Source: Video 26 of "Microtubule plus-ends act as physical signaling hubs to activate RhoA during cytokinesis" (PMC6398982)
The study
The authors film dividing Drosophila S2 cells, flattened on concanavalin A-coated glass, by live TIRF microscopy, which shows only what lies close to the bottom surface of the cell. They ask how microtubules and cytokinesis regulators relate to where RhoA is activated at the cortex.

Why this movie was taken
It is a depletion experiment. Dm MKLP1 (Pavarotti), the kinesin-6 subunit of the centralspindlin complex, was depleted; this is known to co-deplete its partner RacGAP50C. Cells co-express EGFP-Rhotekin, a reporter that binds active RhoA (green in the merge), and Tag-RFP-T-α-tubulin, marking microtubules (red in the merge). Layout: top left, microtubules (MT); top right, Rhotekin; bottom left, merge; bottom right, clock (min:s). Frames are 5 s apart; the clock runs from 00:00 to 04:05. The paper does not say whether 00:00 is anaphase onset in this movie. Scale bar 5 µm.

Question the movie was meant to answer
In a dividing cell depleted of Dm MKLP1, how is the active-RhoA reporter distributed over time, and how does that relate to the microtubules?

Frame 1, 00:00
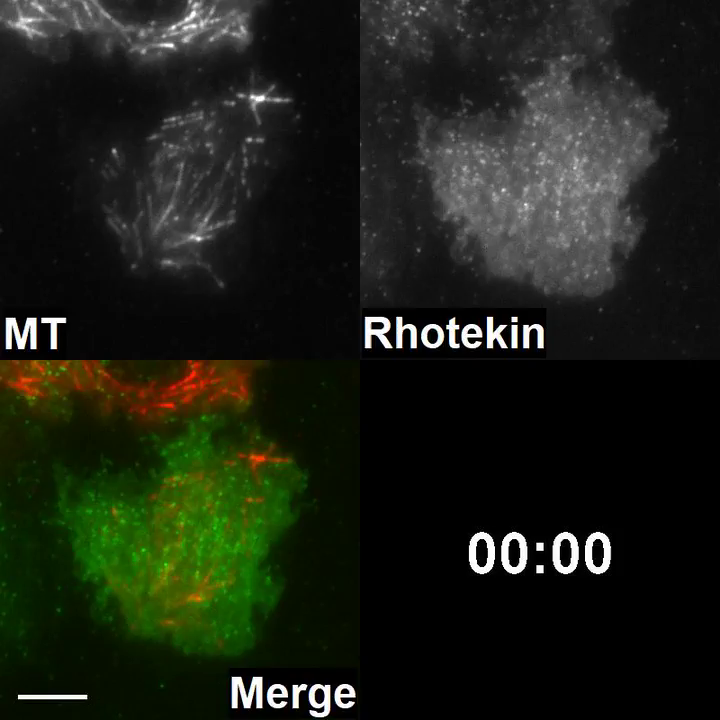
This Drosophila S2 cell is in mitosis and has not yet patterned RhoA at its cortex. Normally, anaphase microtubules carry or activate centralspindlin (the kinesin-6 Pavarotti plus RacGAP50C) near the equator. RacGAP50C binds the RhoGEF Pebble, the fly Ect2 (PMC4838857), which loads RhoA with GTP. Active RhoA then drives formin-dependent actin assembly and, through Rho kinase, myosin II activation, building the contractile ring. Losing Pavarotti, and RacGAP50C with it, tests whether microtubules can still direct RhoA activation to a zone without this complex.

At this moment Rhotekin, which binds RhoA-GTP, covers the whole adherent cortex as a diffuse haze with scattered fine puncta and no equatorial band. Some of that haze is probably unbound reporter in the cytoplasm, so it does not by itself show widespread RhoA activity. Sparse microtubules reach the basal cortex in a bipolar, spindle-like array: their directions converge on two points about 12-14 µm apart. A small star near the cell margin lies about 1 µm from one of them, so it is probably the aster of that pole. Rhotekin shows no clear enrichment along either. The neighbour's dense network around a dark, nucleus-like region suggests interphase. S2 spindles average about 8.6 µm before anaphase elongation (PMC3080273), so this spacing leans toward anaphase, but flattening could also stretch the spindle and without visible chromosomes I can't tell which.

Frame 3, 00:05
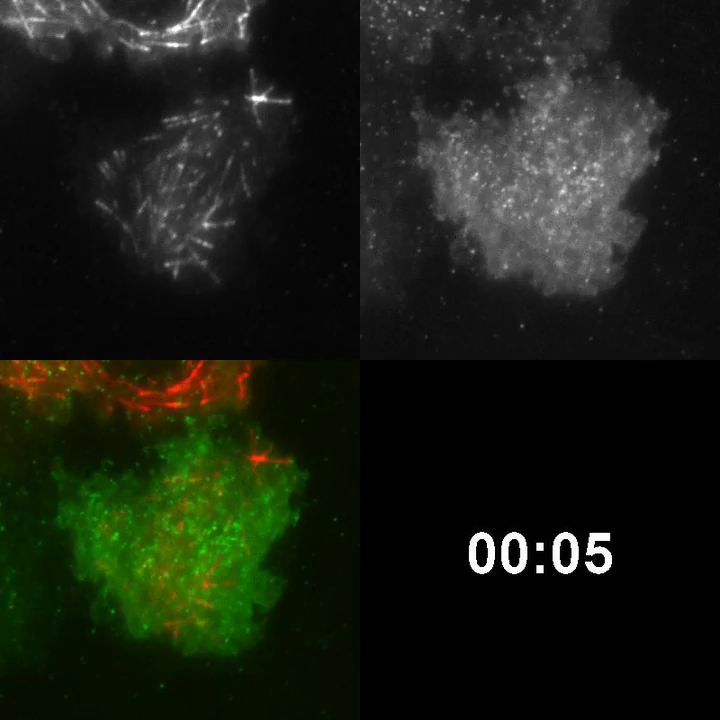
RhoA is still unpatterned after 5 s, while the microtubules at the basal cortex are already rearranging. Most of the short segments in the array have changed position or length, including new tips splayed toward the cell end away from the neighbour. Dynamic instability probably accounts for some of this, but microtubules growing about 10 µm/min would add less than 1 µm in this time, so others have probably just tilted into or out of the thin TIRF layer. The star near the margin stays put and keeps its bright centre, which suggests a stable focus, though not what organises it.

The fine Rhotekin puncta have reshuffled without gathering at microtubule tips, around the star or across an equator. This could reflect brief RhoA-GTP binding or moving vesicles. Similar specks outside the cell mean that not every punctum marks active RhoA. Because the stage is unknown, the missing zone can't yet be blamed on Pavarotti loss.

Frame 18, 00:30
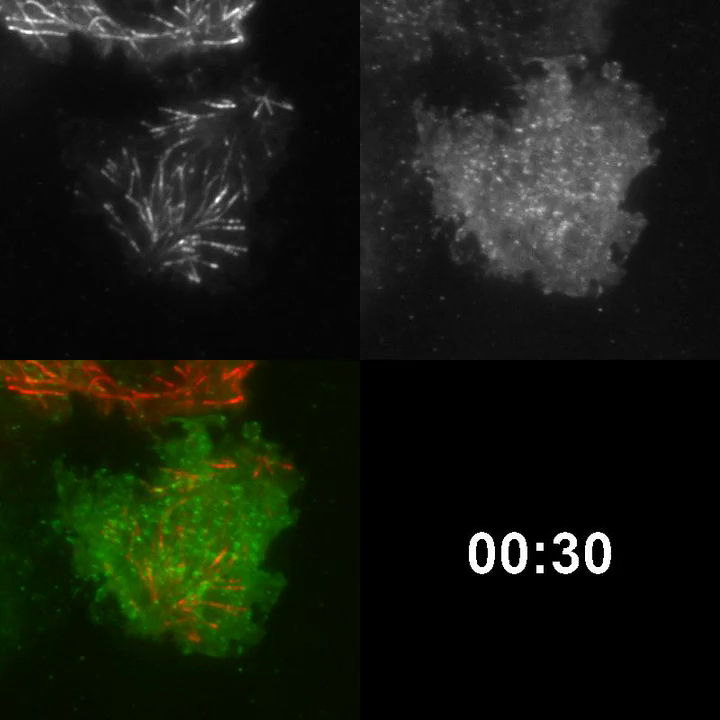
The dividing cell is building longer, more ordered astral arrays, which fits entry into anaphase. Over 25 s, short scattered segments give way to long fibres fanning from the cell end away from the neighbour, some curving through the middle. At the opposite end, a second set lines up beside the marginal star. Falling Cdk1 activity at anaphase onset is known to favour such growth, and 25 s leaves time for several micrometres of polymer. The neighbour's microtubules also change and look sharper, so a small focus shift may contribute, and without chromosomes the stage remains inferred.

The star's bright centre dims and its arms splay, but it keeps its place to within about a micrometre, and fibres in that half of the cell still point toward it. It therefore behaves like the centre of the second aster rather than an unrelated cluster.

Rhotekin still forms no equatorial band and does not build up at the newly extended microtubule ends, and the margin shows only small ruffles, no furrow. If anaphase has just begun, a normal cell might not yet show a zone either, so this can't yet be attributed to Pavarotti loss.

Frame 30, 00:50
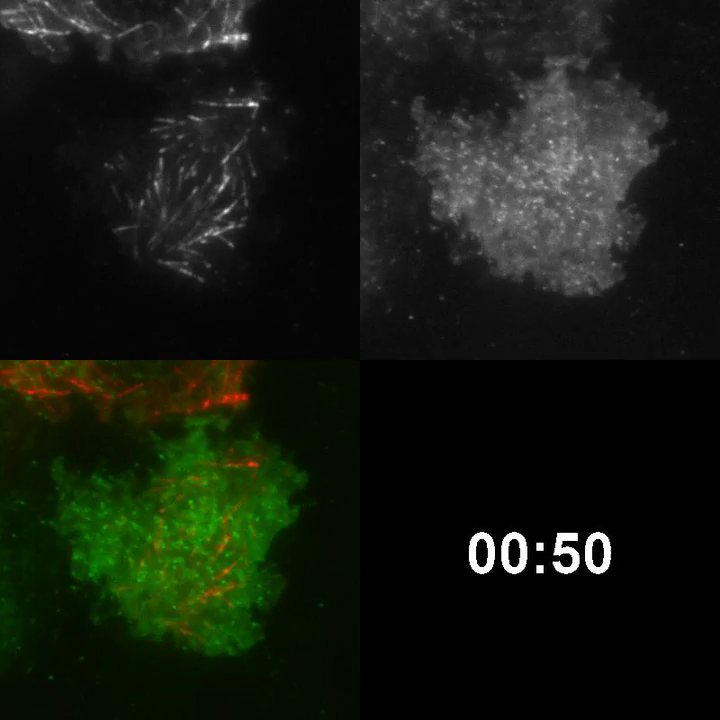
The two microtubule arrays are reorganising into something closer to a pair of facing asters. The marginal star loses its outward arms and regains a bright focus, with its remaining fibres running inward, some along one flank toward the array at the opposite end. This strengthens the case that it belongs to the second aster, although no centrosome marker confirms it. Meanwhile the opposite fan thins on its other flank, while many segments persist through the middle and along the flank facing the star. Selective shrinkage, or fibres tilting out of the TIRF layer, could explain this asymmetry. The array is not simply lengthening, so my inference of anaphase entry remains tentative.

RhoA has not visibly responded. The Rhotekin puncta keep reshuffling, and the slight mid-cell brightening is no larger than frame-to-frame flicker. No tip-associated patches, equatorial band or furrow appear where the arrays approach each other. That is what failed signalling without centralspindlin would look like, but also what a cell still too early to activate RhoA would look like.

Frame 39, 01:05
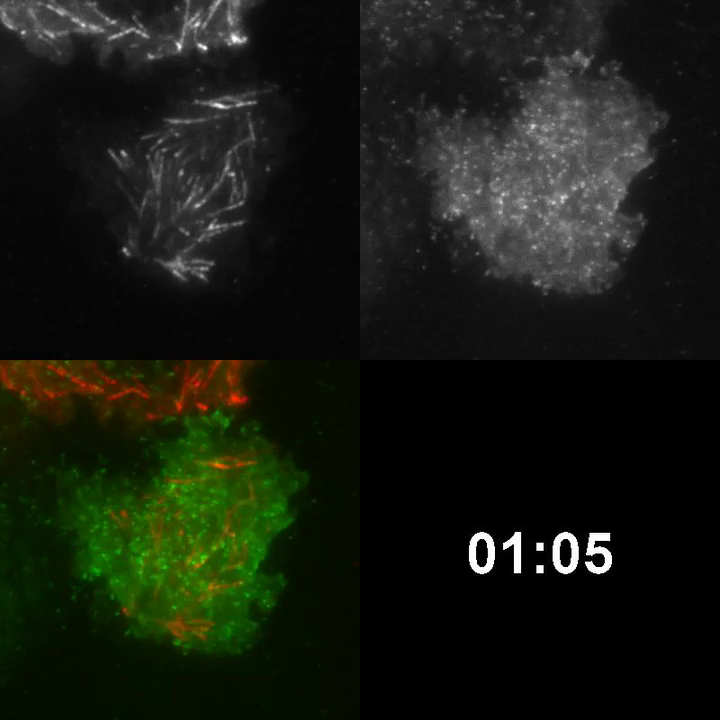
The microtubules at the basal cortex are lengthening and joining into longer tracks, while RhoA-GTP still shows no zone. Near the neighbour, the marginal star's point-like focus gives way to a lens-shaped pair of fibres, and a second long fibre appears alongside. At the opposite end a compact tuft gathers, and new segments reach the flank. Growth fits some of this; bundling or tilting into the TIRF layer could give the rest. Although the bright point is gone, fibres in this half still aim at a spot within about 1.5 µm of where it lay, so the second pole probably persists with its centre above or beside the imaged layer.

Rhotekin puncta remain scattered across the middle, including between the two arrays, and do not line up along the extended fibres or their tips. One side lobe dims progressively and its edge recedes, leaving specks on the glass. This probably reflects local retraction or lifting from the substrate. Without Rhotekin enrichment there, I see no reason to call it a furrow. Missing centralspindlin remains one explanation, an early stage another.

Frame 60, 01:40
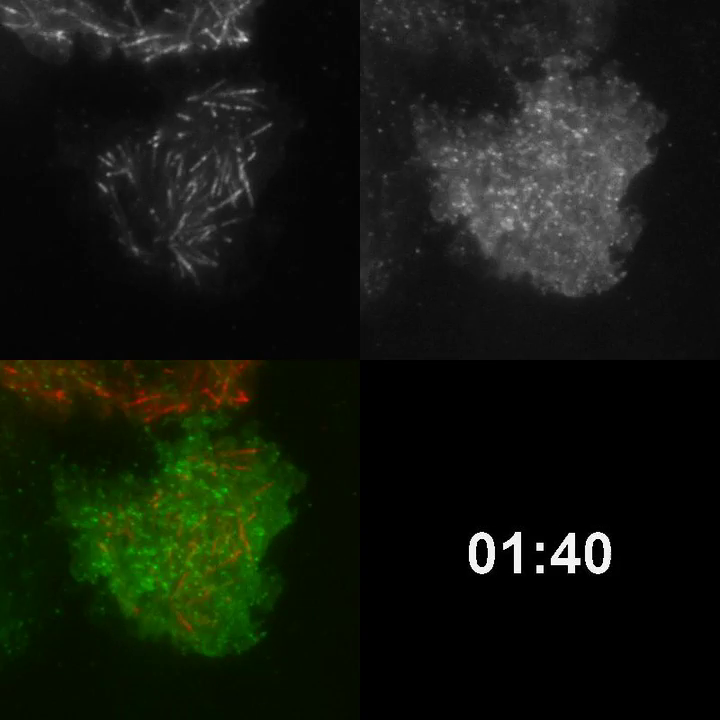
The microtubule arrays keep turning over at the basal cortex without settling into stable bundles or recruiting the RhoA reporter. Near the neighbour, the lens-shaped pair opens into two separate fibres within about 15 s, then dims into a looser V. At the opposite end the compact tuft disperses, and by 01:40 a fresh fan spreads from roughly the same end, while splayed tips collect on one flank. This makes my "joining into longer tracks" too strong: those were probably transient overlaps of dynamic fibres. A fan rebuilding at one end fits continued growth from a pole, but tilting into the TIRF layer remains possible.

Rhotekin stays a haze with shuffling puncta, with no lasting patch at the flank tips or along the V. The margin ruffles, yet its indentations do not deepen into a furrow. Microtubules thus keep reaching the cortex without detectable local RhoA activation, as centralspindlin loss would predict, though without a marker of anaphase onset an early stage is still not excluded.

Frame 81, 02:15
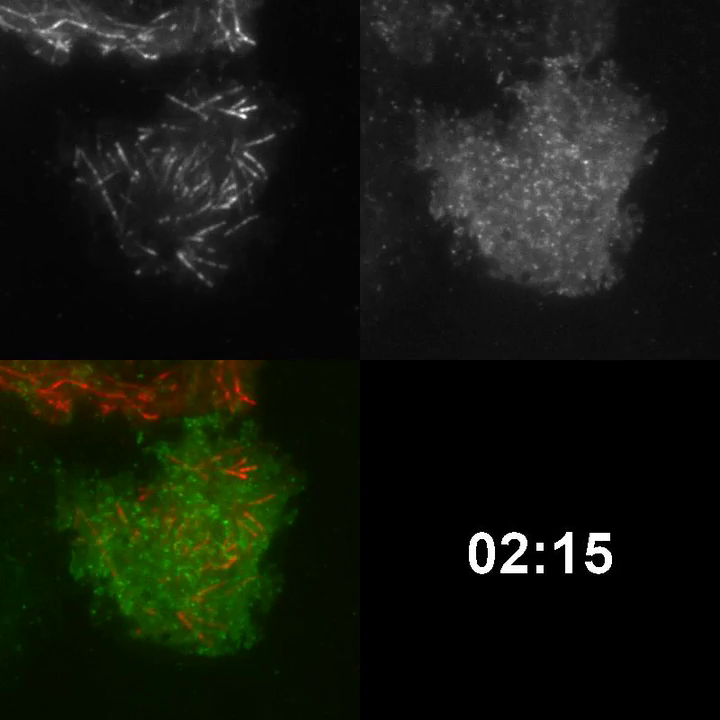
The microtubule array is spreading outward, with tips now reaching close to the margin on both flanks, yet the cortex beneath still shows no RhoA zone. The main change is in the side lobe, which was almost free of microtubules before: tips cross into it by 01:45, and a long fibre then runs near its edge. On the opposite flank, splayed tips also end farther out, while the middle keeps mostly short segments. Astral elongation, as expected in anaphase, would explain this, although fibres tilting into the TIRF layer could contribute. Individual fibres remain short-lived: a long track through the middle at 01:55 is broken up by 02:00, and near the neighbour the fibres cross, then regroup into a small claw.

Rhotekin forms no patches at these peripheral tips and no band between the arrays. It has dimmed by about a fifth overall since the start, and the neighbour's haze dims too, so bleaching is likely and I don't read it as falling RhoA activity. The margin becomes more ragged without furrowing. Since tips now approach the cortex on both sides, lack of microtubule contact is a weaker explanation for the missing zone; failed signalling without centralspindlin or an early stage both remain possible.

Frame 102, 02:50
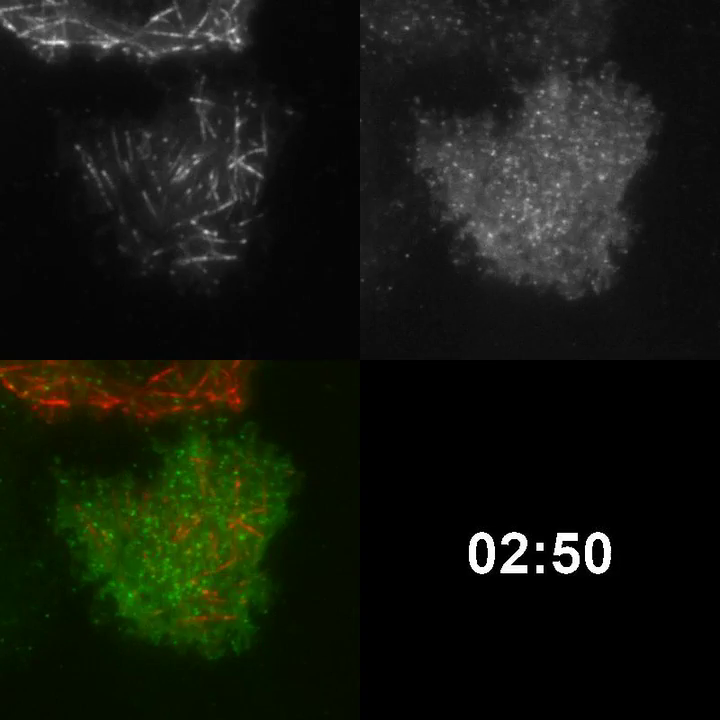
The microtubules are swinging from a mixed, crosswise pattern toward lengthwise alignment, yet the cortex still does not activate RhoA in any zone. On one flank, a comb of roughly parallel fibres appears by about 02:25 and lengthens toward the end away from the neighbour, as fibres radiating from a pole there might. In mid-cell, short segments gather into a tight, roughly parallel group that is brightest around 02:25-02:30 and is still there at 02:50. Near the neighbour, the claw disperses within 15 s, and lengthwise fibres have replaced the crosswise ones by 02:45. The outward spread I described is not general: at the far end, fibres pointing to the margin give way by 02:50 to crosswise ones set farther back. Such rapid replacement suggests catastrophe and regrowth, or tilting into and out of the TIRF layer, rather than rotation of intact fibres.

Rhotekin puncta occasionally coincide with microtubules in the middle, but no overlap persists or grows into a patch, as expected by chance among so many specks. Without a band or furrow, the failure to focus RhoA is now more persistent, though its cause still depends on the unknown mitotic stage.

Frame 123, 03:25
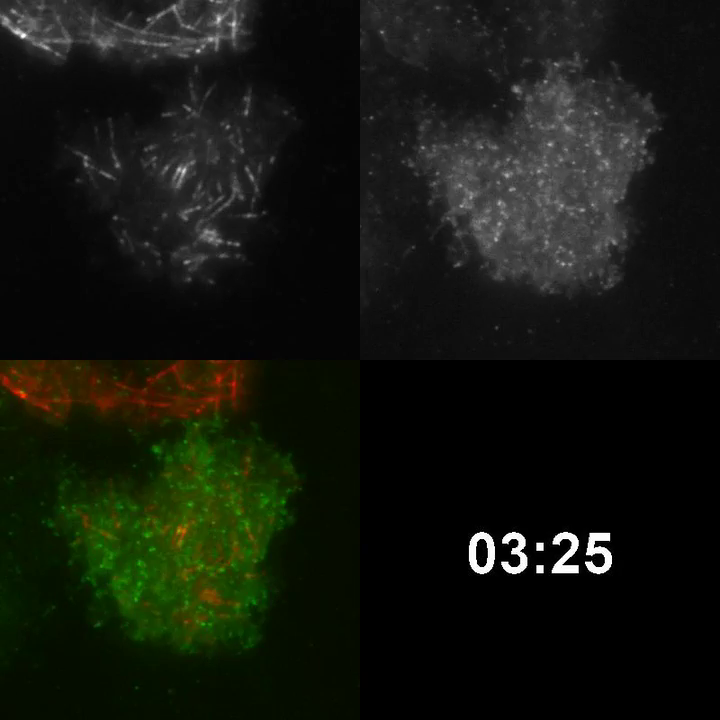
The microtubules keep turning over at the basal cortex without overall loss, but they withdraw from one area, and RhoA activity remains unfocused. From about 02:55 a microtubule-poor patch opens between the flank comb and the far end of the cell and persists to 03:25. Rhotekin over the patch is undiminished relative to the rest of the cell, so the membrane has probably stayed on the glass while fibres shrank back or lifted away from it. The comb thins to a few fibres, and at the far end the long crosswise fibres give way to short segments around a compact clump, so the lengthwise alignment I described did not last.

The mid-cell group of roughly parallel fibres persists through the interval. Its dip at 03:15 mostly follows a brief tubulin dimming that also affects the neighbour, so it is not good evidence of fibres leaving and returning. The group might be a loose bundle or neighbouring fibres from one pole; polarity, and therefore midzone-like overlap, cannot be judged.

Rhotekin forms no lasting patch over this group; the mixed signal in the merge is probably chance overlap of puncta, haze and bright tubulin. The margin becomes more fringed, with fine projections on one flank that probably reflect local retraction, but no furrow forms. Repeated microtubule contact still does not visibly focus RhoA, consistent with centralspindlin loss, although the stage remains unknown.

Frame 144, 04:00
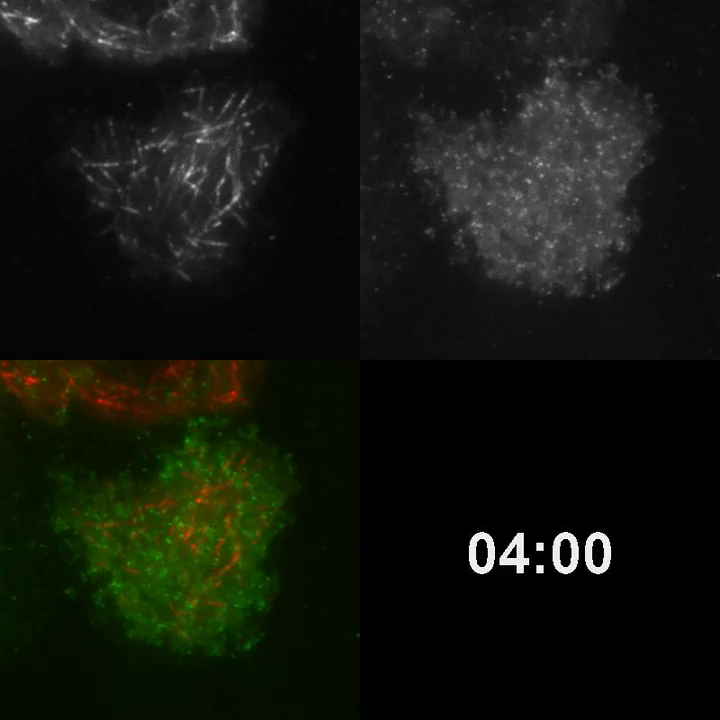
The microtubules regain contact with parts of the cortex they had left, again without focusing RhoA activity. The compact clump at the far end opens into crossing fibres by 03:30 and is gone by 03:45. From about 03:45 scattered fibres re-enter the microtubule-poor patch beside the far end. Long fibres meanwhile extend through the half nearer the neighbour, a crosswise fibre spans the side lobe from about 03:50, and an angled track recurs along the opposite flank from about 03:40 to 04:00. The mid-cell parallel group loosens into a mesh, so it now looks less like a stable midzone-like bundle. Regrowth probably contributes, along with fibres tilting into the TIRF layer.

Rhotekin remains a dimming haze with shifting puncta and does not build up even beside the recurring flank track; bleaching could explain the dimming. The margin stays ragged, without a deepening furrow. Over four minutes, tubulin contact alone has not visibly patterned RhoA. That supports a need for centralspindlin if this cell is in anaphase, which these two markers cannot establish.

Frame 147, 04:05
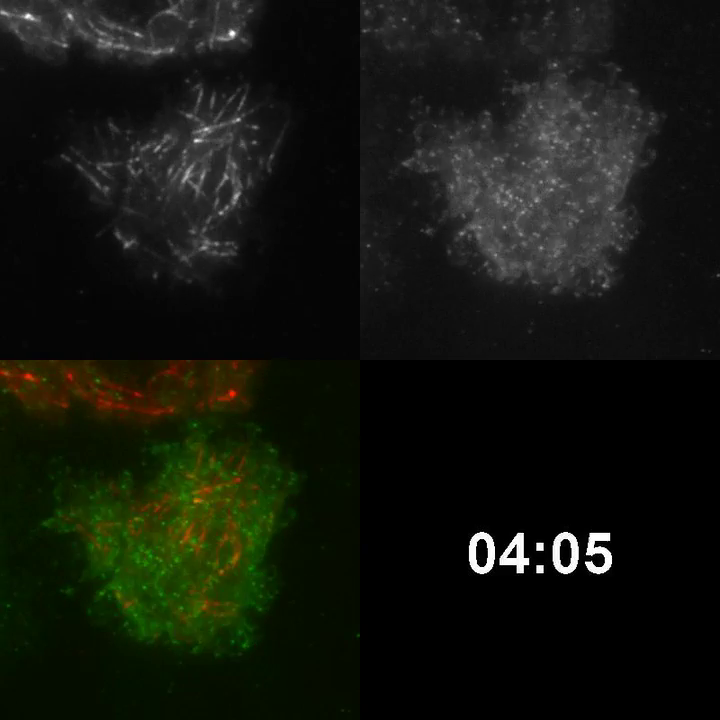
The cell ends the movie with microtubules still remodelling at its basal cortex and no RhoA zone. In 5 s, the crosswise fibre in the side lobe fades to its inner part, and a pair of oblique fibres about 4 µm long, one of them already faintly present, points toward the lobe's tip. The recurring track on the opposite flank thins and breaks up toward the far end. Polymerisation at typical rates would add less than 1 µm in one interval, so existing fibres have more likely swung sideways or tilted into the TIRF layer to make the lobe pair.

Rhotekin does not build up along the lobe pair or beside the track. A loose group of puncta in a microtubule-poor part of the middle is within the usual flicker, and no furrow forms. Throughout these four minutes, repeated microtubule contact has not visibly focused RhoA-GTP. In the same study's undepleted cell, filmed the same way, the reporter builds up in cortical patches at the cell periphery within two to three minutes of anaphase onset, with the equatorial band only after five. The missing early patches are thus more telling than the missing band. This fits centralspindlin linking the two, but without confirmed anaphase in this cell it cannot establish it alone.

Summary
In dividing cells, centralspindlin is thought to let microtubules direct the RhoGEF Pebble to the equatorial cortex, where RhoA-GTP then drives actin assembly and myosin II contraction. Here the cell is depleted of Pavarotti and, as known from other work, RacGAP50C.

At 00:00 sparse microtubules form a bipolar array whose fibres converge on two points about 12-14 µm apart, one of them beside a small star near the margin. The arrays never settle. Longer fibres fan out by 00:30, tips enter the side lobe from 01:45, a parallel group gathers in mid-cell from 02:25, and a patch near the far end is nearly free of microtubules from 02:55 until fibres return about 03:50. By 04:05 a mesh fills much of the cell. Growth, shrinkage and tilting through the thin TIRF layer probably all contribute. The spacing of the convergence points shows no lasting increase.

Throughout, Rhotekin remains a haze with shifting puncta. It dims by about a third, and the neighbour's haze dims too, so bleaching is the likely cause. The margin retracts locally and becomes fringed, but no equatorial band or furrow forms.

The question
Rhotekin stays spread across the adherent cortex, with no equatorial zone and no lasting enrichment at microtubule tips or along fibres. This holds when two arrays face each other (00:50), when tips enter the side lobe (from 01:45), when parallel fibres gather in mid-cell (02:25 to 03:25) and when a mesh fills the cell (04:05). Occasional overlaps with puncta look like chance. The reporter at the cell rim stays at about 0.8 of its level in the centre from start to end. In the same study's undepleted cell this ratio rises from 0.7 to about 1.0 by three minutes after anaphase onset and nearly 1.2 by five, as patches form at the periphery; the equatorial band appears only later.

The movie answers the descriptive question clearly for this one cell's basal cortex: the early peripheral patches seen in the control are missing. It ends before a control band would be obvious, so the missing band says less. It only partly supports a need for centralspindlin: anaphase onset is unmarked, no rescue is shown, one control cell is a thin comparison, and TIRF would miss RhoA activity higher up. The pole spacing, longer than the 8.6 µm average before anaphase elongation (PMC3080273), leans toward anaphase, but cell flattening and the lack of further elongation leave this open.

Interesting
1. Microtubule contacts spread into the side lobe from about 01:45 and stay there. This could mean mitotic progression with astral growth. I am fairly sure of the spread, unsure of its cause. A histone marker with EB1 tracking would time it against anaphase and separate growth from tilting.

2. The marginal star at 00:00 loses its bright point after 00:50, yet fibres in that half keep aiming close to its site until about 01:25. It is probably the second pole's aster, with its centre leaving the imaged layer; crossing fibre ends are less likely. My confidence is moderate. A centrosome marker such as Centrosomin, with imaging through the cell's depth, would test it.

3. Rhotekin puncta persist while the haze dims. They could be small RhoA-GTP clusters, vesicles or reporter aggregates. I am confident that they persist, but not of their identity, since similar specks lie on the glass. A Rhotekin mutant unable to bind RhoA, RhoA inhibition with C3 transferase, and a membrane marker would test this.

